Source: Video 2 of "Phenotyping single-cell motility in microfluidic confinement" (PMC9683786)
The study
The authors trap single motile algae in water-in-oil droplets held in shallow circular microwells, track each cell with high-speed imaging, and test how confinement, light and chemical changes affect its swimming. Two species are compared: the freshwater Chlamydomonas reinhardtii (2 cilia) and the marine Pyramimonas octopus (8 cilia).

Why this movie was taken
It gives examples of baseline swimming of wild-type P. octopus, without stimulation. Four panels, left to right, each show one cell in a trap of 200, 120, 60 or 40 µm diameter (number at top left). Brightfield, no fluorescent marker; red light (long-pass filter, 610 nm) is used to avoid light responses. Traps are about 30 µm deep, so swimming is largely in the image plane. Recordings were made at 500 frames per second; the movie shows only a subset of frames, with a printed clock from 0.000 to 29.904 s. Scale bars: 20 µm (200 and 120 panels) and 10 µm (60 and 40 panels); panels differ in magnification.

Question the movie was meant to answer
How does a single P. octopus cell move over time, and which parts of the arena does it visit, in traps of different size?

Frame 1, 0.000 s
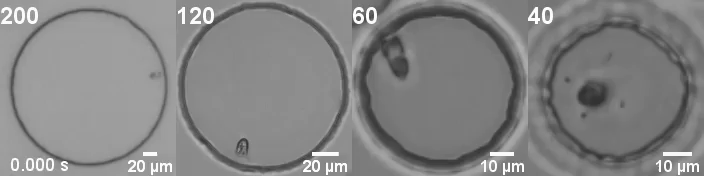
Each water droplet holds one *Pyramimonas octopus*, a marine green alga that swims with eight cilia arising from a pit at its anterior end. Dynein motors bend these cilia, and propulsion depends on how the cell coordinates them. Earlier work on this species describes three states: long stops with quiescent cilia, runs of coordinated beating, and shocks of under 0.1 s in which the beat reverses (PMC7616082). With no stimulus and only long-wavelength red light, any switching here should be largely spontaneous or triggered by the boundary. The traps, from more than ten body lengths across to only a few, probe how often a cell meets the wall and whether it stays there.

At the start, the cells in the three larger traps lie close to the boundary, while the one in the 40 µm trap sits off-centre, clear of the wall. The 60 µm cell is elongated, with about 15 µm of it in view, its paler end at the wall and its denser end, probably rich in chloroplast, facing inward. The 40 µm cell looks compact and rounded, probably seen end-on, which the 30 µm depth permits. Four specks ring it about 8–13 µm from its centre; they may be debris, or parts of outstretched cilia crossing the focal plane. One frame cannot distinguish resting from swimming cells, nor show a lasting wall preference.

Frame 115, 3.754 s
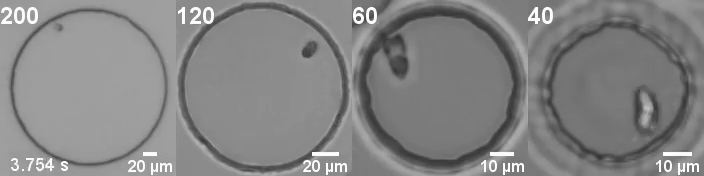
Three of the four cells change what they are doing, at different times, as expected if each sets its own ciliary activity without a shared cue. The 200 µm cell is parked until about 0.21 s, then jumps some 13 µm inward within 0.1 s, dense end leading and pale end still toward the wall. That backward step fits a shock, the usual way out of a stop in this species (PMC7616082). Coordinated beating then drives it, pale end first, clockwise most of the way around the wall at about 250 µm/s; it slows from about 1.8 s and parks near the upper-left wall by 2.1 s.

The 120 µm cell stays against the wall until 2.70 s, but it is not quiescent: its internal profile changes from sample to sample and its centre jitters by about 1 µm, so beating cilia are probably rolling it while the wall blocks advance. It then backs about 9 µm inward, rounded end first, runs up the left side, reverses near 3.1 s, and returns past the bottom to the upper right by 3.70 s at about 300 µm/s.

The 60 µm cell stays in a long stop. The 40 µm cell is still until about 2.35 s, then tips lengthwise, confirming that its rounded outline was end-on. It swims clockwise over the top to the right wall, stalls there, and sets off again by 3.75 s. The surrounding specks held still with the resting cell and vanished once it moved, favouring quiescent, outstretched cilia.

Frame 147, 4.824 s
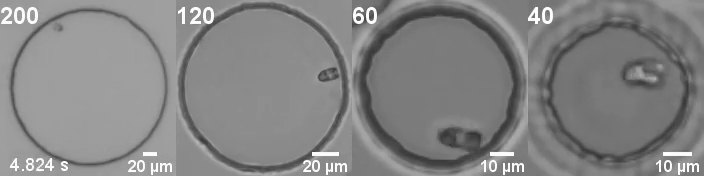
The 60 µm cell breaks its long stop just after 4.56 s by backing off before running. By 4.63 s it has shifted about 10 µm away from the wall with its tapered, dense end leading. It then turns, its notched, pale end now in front, and crosses to the opposite wall at roughly 190 µm/s, so that by 4.82 s this end faces that boundary. The notched end probably holds the ciliary pit between chloroplast lobes, so the first move fits a shock, which in this species pushes the cell backward before forward beating begins (PMC7616082); the cilia themselves are unresolved. Fully exposed, the cell is nearer 19 µm than 15 µm; the wall had hidden its anterior.

The 120 µm cell hovers near the upper right until about 4.42 s, its body roughly 7 µm clear of the side wall. It jitters and tilts slightly, so some cilia may still be active, and they could reach the wall. It then hops about 20 µm to a place beside the right wall and becomes truly still, its profile now unchanging, as expected of quiescent cilia.

The 40 µm cell makes most of a clockwise lap in bursts, stalling for about 0.3 s with its pale end against the left wall and again against the top, rolling and tipping while held. Curvature and these stalls repeatedly redirect it. The 200 µm cell remains stopped.

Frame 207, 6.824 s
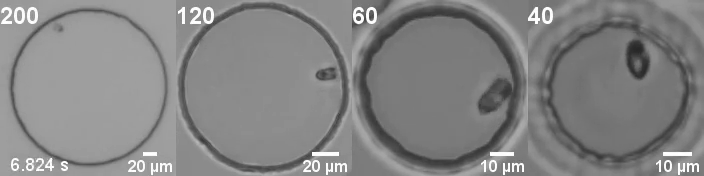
The 60 µm cell has entered a sustained run and turned its trap into a circular track, cruising close to the wall with no visible pause. Its cilia carry it about 2.2 counterclockwise laps in 2 s, at roughly 160 µm/s. The notched end generally leads, angled toward the boundary, so coordinated beating probably keeps driving it into the wall while curvature keeps deflecting it.

The 40 µm cell swims clockwise from the upper right to the bottom wall by 4.98 s and stalls there, notched end outward, until about 5.16 s. It then doubles back to the right-hand wall by 5.36 s. Its net movement becomes small as it creeps counterclockwise along that wall, and its profile changes ever more gradually, so its cilia are probably winding down instead of driving laps; earlier work found that this species also enters stops gradually (PMC7616082). Its contrast flips from bright to dark, probably from a change in depth, and a C-shaped profile at 6.15 s suggests slow rolling that exposes the groove between its lobes.

The 200 and 120 µm cells remain stopped, the latter drifting and tilting only slightly, so long stops coexist with continuous running.

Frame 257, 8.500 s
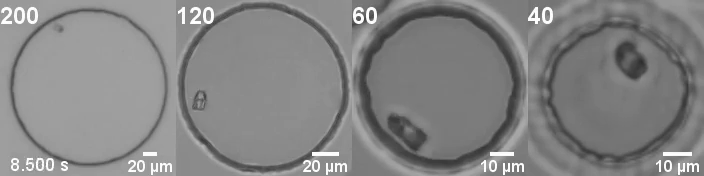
The 120 µm cell leaves its long stop without any shared cue, and probably through a shock. It is still parked beside the right wall at 8.10 s; by 8.16 s it lies about 17 µm inward, rounded end leading, with faint streaks, probably cilia, between its notched end and the wall. It then turns and swims, notched end first, across the upper part of the trap and down the left side by 8.50 s, at well over 300 µm/s. Its cilia therefore reach coordinated beating within about 0.1 s.

The 60 µm cell breaks off its circling and stalls nearly head-on against the wall, notched end outward, from about 7.10 to 7.56 s. By 7.63 s it has jumped about 20 µm inward, dense end leading, which again fits a shock. It turns around by 7.70 s, swims notched end first to the opposite wall by 7.90 s, hesitates there, and from about 8.3 s slides counterclockwise again. A change in beating, and not the wall alone, seems to free it, so the wall does not dictate endless laps.

The 40 µm cell settles into a stop near the wall from about 7.2 s. Faint marks return beside it, supporting the quiescent-cilia reading. The 200 µm cell remains stopped.

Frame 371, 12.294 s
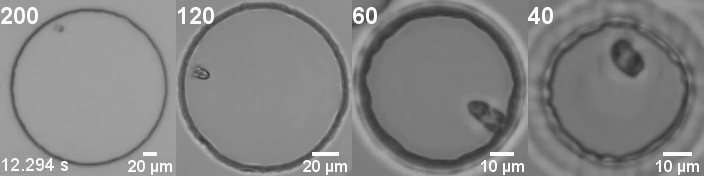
The 60 µm cell drops from near-continuous motion into a long stop. It slides on counterclockwise to the right-hand wall by 8.9 s, slowing as it goes, pivots or rolls there, and from about 9.75 s holds position and posture for at least 2.5 s, notched end against the boundary. Sustained pushing could also pin it, but such steadiness better fits quiescent cilia; ciliary contact with the wall may have triggered the stop.

The 120 µm cell alternates between fast wall-following runs and pinning. It swims down to the lower left, reverses near 8.65 s, and returns clockwise over the top to the right side by 9.21 s, at about 325 µm/s. There it holds place until 11.03 s, but its profile keeps changing and its centre jitters by about 1 µm. Beating cilia are therefore probably rolling it nose-in against the wall. It then backs off several micrometres and runs clockwise past the bottom to the left side in about 0.6 s, at over 300 µm/s, where it is pinned again by 11.70 s. A cell that barely travels is thus not necessarily in the stop state.

The 40 µm cell only creeps 1–2 µm, probably passive drift, and the 200 µm cell stays stopped.

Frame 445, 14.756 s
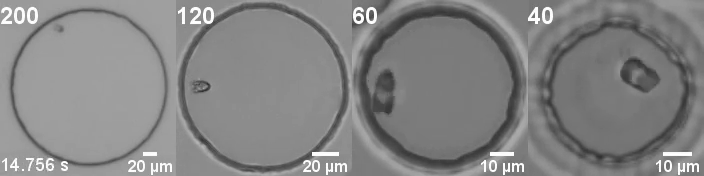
The two smaller traps show stops ending spontaneously and independently, each with a move away from the wall. The 60 µm cell holds its wall-facing posture through 13.24 s, a stop of about 3.5 s. By 13.30 s it has jumped some 20 µm inward, dense end leading, with thin cilia-like streaks trailing from its notched end toward the wall it left. This fits a shock: the cilia push the cell backward before forward beating begins. It tips end-on and changes depth by 13.42 s, then swims counterclockwise with its notched end leading, completing about 1.4 laps by 14.76 s at roughly 160 µm/s.

The 40 µm cell stays parked until 14.70 s, ending a stop of roughly 7.5 s. By 14.76 s it has shifted about 7 µm away from the wall, with faint streaks between it and the boundary, as expected of another shock. Frequent wall encounters therefore do not prevent long quiescence. Whether a run follows is unclear.

The 120 µm cell creeps about 10 µm counterclockwise along the wall with its notched end facing the boundary. Its profile changes from sample to sample, so its cilia are probably beating and rolling it while the wall blocks advance. The 200 µm cell remains stopped.

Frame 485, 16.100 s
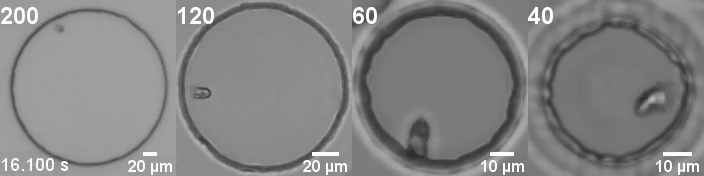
The 60 µm cell is in a sustained run, its coordinated cilia carrying it around the wall. It makes about 1.2 counterclockwise laps in 1.34 s, mostly at 125–190 µm/s, with the notched end leading and angled into the boundary. By 16.10 s it slows to roughly 60 µm/s and faces the bottom wall more nearly head-on. Probably more of its thrust is now spent against the wall, though beating may also be weakening; whether a stop follows is unknown.

The 40 µm cell's restart outlasts a brief shock, but it does not produce a fast run. The cell reaches the right-hand wall by 14.95 s and stays there with its notched end outward, its profile cycling between compact and elongated: the same broad, notched view returns at about 15.29, 15.56 and 15.90 s. This best fits one turn about every 0.3 s, so its cilia are probably beating and spinning it while wall contact limits net travel to about 10 µm.

The 120 µm cell creeps another few micrometres along the wall, still rolling or rocking as it goes, and the 200 µm cell remains stopped.

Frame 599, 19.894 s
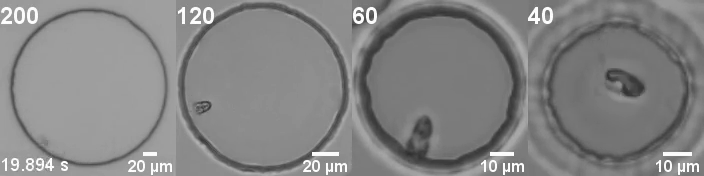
The 200 µm cell finally ends a stop of roughly 16 s. It is still parked at 18.04 s, shifts about 6 µm inward by 18.10 s, then its cilia carry it counterclockwise down the left wall and along the bottom to the lower right by 19.41 s, at about 230 µm/s. By 19.50 s it has stepped back some 10 µm and its pale end has swung around to face the other way; it then runs clockwise to the lower left by 19.89 s. The abrupt backward step and half-turn fit a shock inserted between two runs. The wall guides a run without fixing its direction.

The 60 µm cell's slowdown did lead into a stop: apart from a slight early tilt, it stays beside the bottom wall for over 3 s, notched end outward, probably with quiescent cilia.

The 40 µm cell remains active. It spins against the right wall, leaves near 16.85 s and rounds the bottom to the left wall by 17.1 s. There it rolls again, more slowly, about once in 0.45 s, and works clockwise to the top, where rolling slows further from about 18.5 s. Between 19.81 and 19.89 s it jumps about 15 µm inward, away from the wall its notched end had faced, which fits a shock freeing it. The 120 µm cell creeps another 10 µm or so, still rolling or rocking against the wall.

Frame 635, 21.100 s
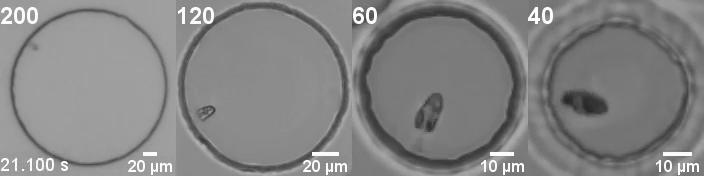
The 200 µm cell keeps to its new direction: its coordinated cilia drive it clockwise up the left wall at about 225 µm/s until roughly 20.4 s. It then slows over about 0.2 s and parks near the upper-left wall. This ending is gentler than a departure, in line with earlier work in which this species enters stops gradually as subsets of cilia fall quiet, but leaves them within milliseconds (PMC7616082).

The 60 µm cell ends a stop of nearly 5 s between 21.01 and 21.10 s. It shifts about 10 µm inward, dense end leading and notched end still facing the wall, with a faint streak, probably cilia, trailing behind. As with its earlier departures, this backward displacement fits a shock, with the cilia pushing the cell away from its anterior; whether a run follows is not yet known.

The 40 µm cell returns to the left side by 20.01 s, then rolls there with its notched end mostly outward and little net travel. The same profiles return about every 0.35 s, so its cilia probably remain active, pressing it against the wall. The 120 µm cell only creeps a few micrometres while rolling or rocking against the boundary.

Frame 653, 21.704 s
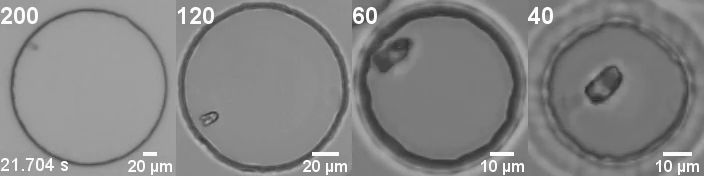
The 60 µm cell passes from backward motion into a full run, supporting a shock as its starting step. It backs another 5 µm or so from the wall by 21.15 s, then turns and changes depth as it reaches the right-hand wall by 21.31 s. Its coordinated cilia then carry it counterclockwise to the upper left at about 115–190 µm/s.

The 40 µm cell shows that wall-pinning is active swimming: its rolling profiles at 21.10 and 21.15 s recur at 21.50 and 21.55 s, which best fits one spin about every 0.4 s. Its cilia probably keep generating torque while the wall blocks advance. By 21.70 s it has moved about 10 µm inward, dense end leading, with faint streaks between its wall-facing end and the wall, possibly cilia. This again fits a shock-driven backward release, though a single frame cannot confirm it.

The 120 µm cell shifts about 5 µm while its profile changes, favouring weak ciliary activity over drift; the 200 µm cell remains stopped.

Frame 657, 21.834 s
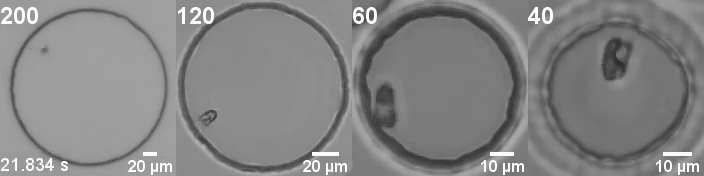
The 40 µm cell follows its backward release with a turn and then forward swimming, supporting the shock interpretation. By 21.76 s it has swung roughly 110° with only about 3 µm of net displacement, and faint streaks, probably cilia, now project from its upper end instead of toward the wall it left. It then advances about 7 µm toward the top wall at roughly 100 µm/s, notched end leading. Its cilia have probably changed from a brief pushing beat to coordinated forward beating within about 0.1 s, letting it escape the wall that had blocked its advance.

The 200 µm cell ends a stop of about 1 s. At 21.76 s it is still parked with its pale, ciliated end toward the wall; by 21.83 s it has moved about 16 µm inward at more than 200 µm/s, and because its dense end faced inward, this must begin as a backward step. A shock is therefore the likelier reading.

The 60 µm cell continues counterclockwise down the left wall at 160–175 µm/s, while the 120 µm cell stays in place but keeps rolling or rocking against the wall.

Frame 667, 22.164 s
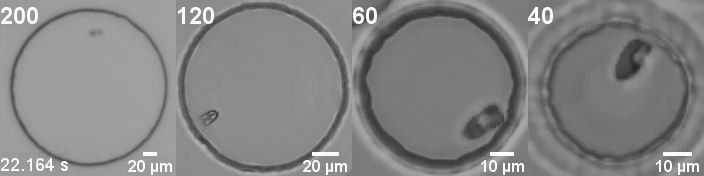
The 40 µm cell's escape ends in a new pinning. Its notched end reaches the top wall and advance stalls by 21.88 s, but its cilia keep beating: the notch appears on one side, face-on, on the other side, and back on the first by 22.16 s. This best fits one spin in about 0.33 s, close to the earlier estimate of 0.4 s, so blocked advance barely changes the rolling. By 22.16 s it has tilted and slipped about 8 µm clockwise, as uneven thrust against the curved wall probably begins to deflect it.

The 200 µm cell's inward step turns into a run. It turns almost in place by 21.88 s, bringing its pale end to the front, then travels clockwise at about 250–300 µm/s, some 25–30 µm clear of the side wall. The sequence of backward step, turn and forward swimming fits a shock followed by coordinated beating.

The 60 µm cell runs on counterclockwise at 145–170 µm/s, notched end leading, rolling as it goes. The 120 µm cell remains pinned and keeps rolling or rocking, so its cilia are probably active too.

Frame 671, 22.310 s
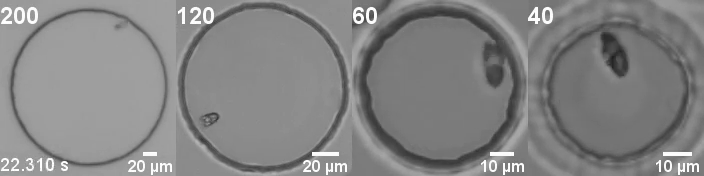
The 40 µm cell stays pressed against the top wall, but its earlier clockwise slip does not develop into travel. Its anterior swings back through about 55°, and its wall-facing tip slides roughly 14 µm counterclockwise. Meanwhile the notch turns from one side to face-on and then to a near edge-on profile, which fits about half a spin in 0.15 s and agrees with the earlier 0.33 s period. The swing may therefore be a wobble coupled to rolling, with slightly uneven thrust from the cilia sweeping the anterior around; that would make the previous slip part of this wobble rather than simple deflection by wall curvature.

The 200 µm cell runs nearly straight at about 240–280 µm/s until its leading end reaches the wall, showing how curvature brings even a cell in open water into contact. The 60 µm cell continues counterclockwise at about 175–190 µm/s, notched end leading. The 120 µm cell stays in place against the wall, rocking slightly.

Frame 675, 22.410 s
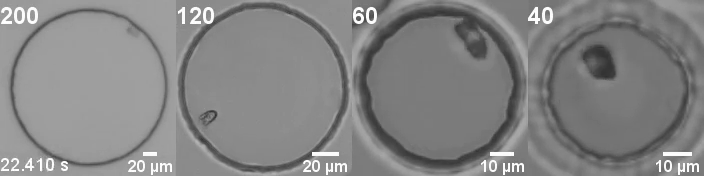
The 40 µm cell is swung farther by its unequal ciliary thrust. Its anterior moves about 30° farther counterclockwise by 22.36 s, while the body shifts about 5 µm along and away from the top wall. A hooked profile exposes the groove between its lobes, then the body shortens from roughly 16 to 12 µm with little further travel, as expected if it tips toward end-on and turns into the trap's depth. The cell may be peeling off the wall, or this may be a larger excursion of the same wobble; its centre remains close to the boundary, so escape is not yet shown.

The 200 µm cell meets the wall without stopping; its cilia keep driving it clockwise at about 170–240 µm/s, so contact merely redirects the run. The 60 µm cell continues counterclockwise, notched end angled into the wall, slowing to roughly 120–160 µm/s.

The 120 µm cell barely moves but pivots by some 15°, too fast for thermal rotation, so some of its cilia are probably active.

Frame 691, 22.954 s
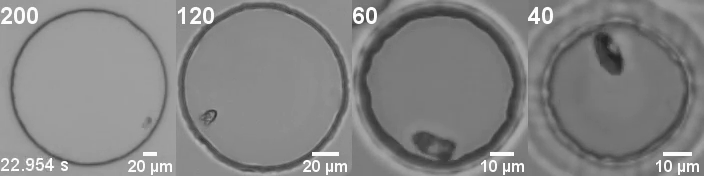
The 40 µm cell does not escape. By 22.50 s it is lengthwise again, one end toward the top wall, and it shifts only about 5 µm overall, ending with that end at the wall. A hooked profile at 22.76 s shows that the notched, ciliated end still faces outward. The notch moves from one side to the other and its outline alternates between broad and narrow, so its cilia probably keep rolling it while the wall blocks advance. Its turn toward end-on was a brief excursion from pinning.

The 60 µm cell's cilia sustain coordinated thrust through just over half a counterclockwise lap at about 140–170 µm/s. Its forked, notched end leads into the wall at 22.61 s, and its changing profile shows continued rolling.

The 200 µm cell runs clockwise down the right side at about 220–275 µm/s, so wall contact has not triggered a stop. The 120 µm cell only rolls or rocks in place, consistent with cilia beating against the wall.

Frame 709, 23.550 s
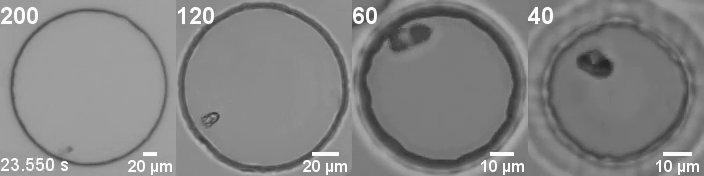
The 200 µm cell keeps running clockwise along the bottom wall but loses speed gradually, from about 280 µm/s to 140 µm/s. This contrasts with its earlier abrupt halt. Its cilia may be weakening or spending more thrust against the boundary, and unseen motion in depth could also contribute; a stop is not yet evident.

The 60 µm cell sustains coordinated beating through just over half a counterclockwise lap at about 130–170 µm/s. Its open notch faces forward at 23.28 s and then changes profile, so it is still rolling as it runs.

The 40 µm cell stays pinned at the top until about 23.42 s, spinning without advancing: its outline goes narrow, broad and narrow again by 23.15 s, which fits half a spin in roughly 0.2 s and the earlier 0.33–0.4 s period. By 23.55 s it has shifted about 4 µm counterclockwise, swung and shortened, probably tipping toward end-on. A similar tilt failed to free it before, so this is not yet an escape.

The 120 µm cell only rocks in place.

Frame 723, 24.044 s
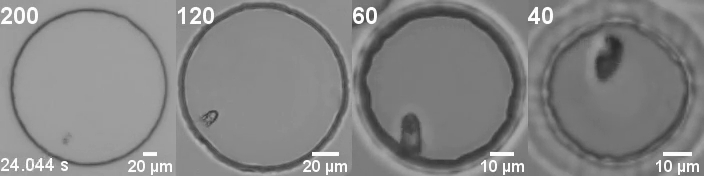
The 200 µm cell's gradual slowdown ends in a brief stop. It moves only about 6 µm farther clockwise by 23.70 s, holds its place until about 23.94 s, pale end toward the wall, then lies about 15 µm inward at 24.04 s. By then its pale end already points inward, so a half-turn is packed into the same 0.1 s. This resembles its departure at 21.83 s and fits a shock passing quickly into forward swimming, although the backward step itself is not caught.

The 40 µm cell's tilt was again not an escape. The cell tips to a compact profile by 23.70 s, swings lengthwise nearly in place, then advances about 5 µm toward the top wall. Its grooved profile is nearly unchanged from 23.94 to 24.04 s, when the earlier spin would have turned it by a quarter or more, so rolling has probably slowed or paused.

The 60 µm cell runs counterclockwise at about 120–140 µm/s until 23.83 s, then slows to about 45 µm/s as it turns steeply into the bottom wall. A similar slowdown preceded its last long stop, but it has not yet halted. The 120 µm cell only rocks against the wall.

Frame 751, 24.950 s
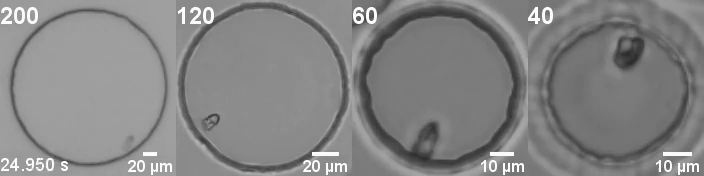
The 200 µm cell's inward jump was the start of a run: its cilia carry it, pale end leading, through open water to the right side at about 235 µm/s. Between 24.55 and 24.62 s it steps back about 10 µm, dense end first, swings its pale end through roughly a right angle, and accelerates clockwise down the right side, regaining about 220–250 µm/s. A backward step between two runs fits a shock. Because its body is still some 15 µm from the side wall, body contact probably did not cause it; outstretched cilia touching the wall, contact with the floor or ceiling, or a spontaneous shock could.

The 60 µm cell's slowdown again ends in a stop. It slides and tilts about 5 µm counterclockwise, then from roughly 24.35 s holds nearly still, pale end to the wall, probably with quiescent cilia.

The 40 µm cell has stopped its fast spinning. Its notch turns gradually from the side toward face-on over 0.9 s while the body shortens and shifts about 5 µm, so weak ciliary activity or passive rotation is likelier than full beating. The 120 µm cell only rocks against the wall.

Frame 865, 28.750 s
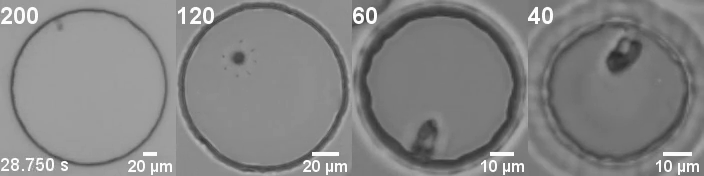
The 120 µm cell ends a long bout pinned at the wall and then gives the clearest view yet of the stop state: quiescent cilia held out around the body. It still rocks at 25.55 s, backs off and hops to a second wall-side position by 25.68 s, and pauses there until 26.10 s. By 26.15 s it has moved inward again, with faint streaks, probably cilia, toward the wall. It then runs counterclockwise past the bottom and up the right side, leaves the wall near 26.9 s, and halts about 30 µm from the side wall, turning end-on by about 27.15 s. Dots, first seen within 0.2 s, come to ring it about 11–14 µm from its centre. Seven are visible, mostly about 40–50° apart with one wider gap, matching eight cilia with one unseen; the ring turns only a few degrees over the last second. Stops therefore need no side-wall contact, though floor or ceiling contact remains possible. This also supports the ciliary reading of the specks around the 40 µm cell.

The 200 µm cell runs clockwise along the bottom and left walls at roughly 220 µm/s, slows from about 26.2 s, and parks at the upper left by 26.5 s. The 60 µm cell extends its stop beyond 4 s, and the 40 µm cell only drifts and tilts slowly, probably quiescent too.

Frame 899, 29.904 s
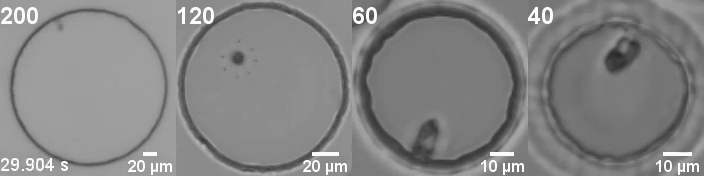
All four cells finish the movie in the stop state, which in this species seems to be a maintained condition and not just a gap between runs. The 120 µm cell still holds its ring of outstretched cilia almost unchanged around its end-on body, more than 2 s after it was first seen. Beating cilia would blur or rearrange that pattern. The 40 µm cell keeps its notch facing the same way and slips by only about 0.5 µm; at its earlier spin rate it would have turned about three times, so its cilia are probably quiescent too. The 60 µm cell extends its stop beyond 5 s, and the 200 µm cell's reaches at least 3 s.

Across the recording, runs mostly follow the wall and many stops occur beside it, but the 120 µm cell shows that stopping does not require the side wall. With one cell per trap, effects of trap size cannot be separated from differences between individuals.

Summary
*Pyramimonas octopus* moves by switching its eight cilia between quiescence and coordinated beating, but beating does not always produce travel, because a cell can be pinned nose-in at the wall while its cilia roll it. Switches came at different times in each trap, so each cell probably sets its own activity. The 200 µm cell ran clockwise from about 0.25 s, rested from 2.1 to 18 s, then ran in bouts at roughly 220–250 µm/s, reversing near 19.45 s, and parked by 26.5 s. The 120 µm cell spent most of the movie pinned but active at the wall (0–2.7, 9.2–11.0 and 11.7–25.6 s), broken by wall-following runs at about 300 µm/s; it was truly still only from about 4.6 to 8.1 s and, end-on, from 27.2 s. The 60 µm cell alternated counterclockwise circling at about 120–190 µm/s (for example 4.8–6.9 s, 13.5–16.0 s and 21.3–23.9 s) with stops of several seconds. The 40 µm cell swam in short bursts from 2.4 s, rested from about 7.2 to 14.7 s, then often spun against the wall until about 23.4 s. All four ended stopped.

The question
The movie answers this partly. Movement is intermittent: runs begin and end without an applied stimulus, separated by true stops of up to about 16 s or by wall-pinning. Cells mostly stay at the edge. In the 200 and 120 µm traps the cell's centre lay within 17 µm, about one body length, of the side wall for 95% and 87% of sampled frames, although that rim is only about 31% and 49% of the area; much of this is time spent parked or pinned. Runs also follow the wall, because curvature deflects cells without necessarily stopping them, as the 60 µm cell shows (22.954 s). The interior is visited mainly just after departures, during occasional crossings, and once at rest (29.904 s). With one cell per trap and 30 s each, the movie cannot separate trap size from individual differences.

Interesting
1. *Outstretched resting cilia.* From about 27.3 s, dots come to ring the end-on 120 µm cell, matching splayed, still cilia. Stopping may be an actively held posture, or the cell may be anchored to the floor or ceiling. I am confident these are cilia but unsure about anchoring. Focal stacks, or gentle flow past resting cells, would test it.

2. *Pinned but beating.* The 40 µm cell spins about every 0.3–0.45 s while its advance is blocked (for example 15–16.8 and 20.1–23.4 s), and the 120 µm cell's profile keeps changing at the wall, recurring about every 0.27 s, unlike its true stops. Ciliary torque may persist when thrust is balanced by the wall, so a position-based tracker could mistake pinning for rest. I am confident about the activity, moderately sure of the periods, which come from recurring profiles. The full 500 frames per second record would settle them.

3. *Backward release.* Cells in all four traps start moving by stepping away from the wall, and where orientation is clear the dense or rounded end leads before they turn and swim forward: the 200 µm cell (0.29 and 21.83 s), the 120 µm cell (2.75 and 8.16 s), the 60 µm cell (4.63, 7.63, 13.30 and 21.10 s) and the 40 µm cell (21.704 s). Similar back-steps split two runs of the 200 µm cell (19.5 and 24.6 s). This matches earlier work in which about 94% of exits from stops go through a shock (PMC7616082); here it also frees pinned cells, so it may serve as an escape manoeuvre, perhaps calcium-triggered. The displacement is clear; the trigger is a guess. High-magnification ciliary imaging and lowered external calcium would test it.

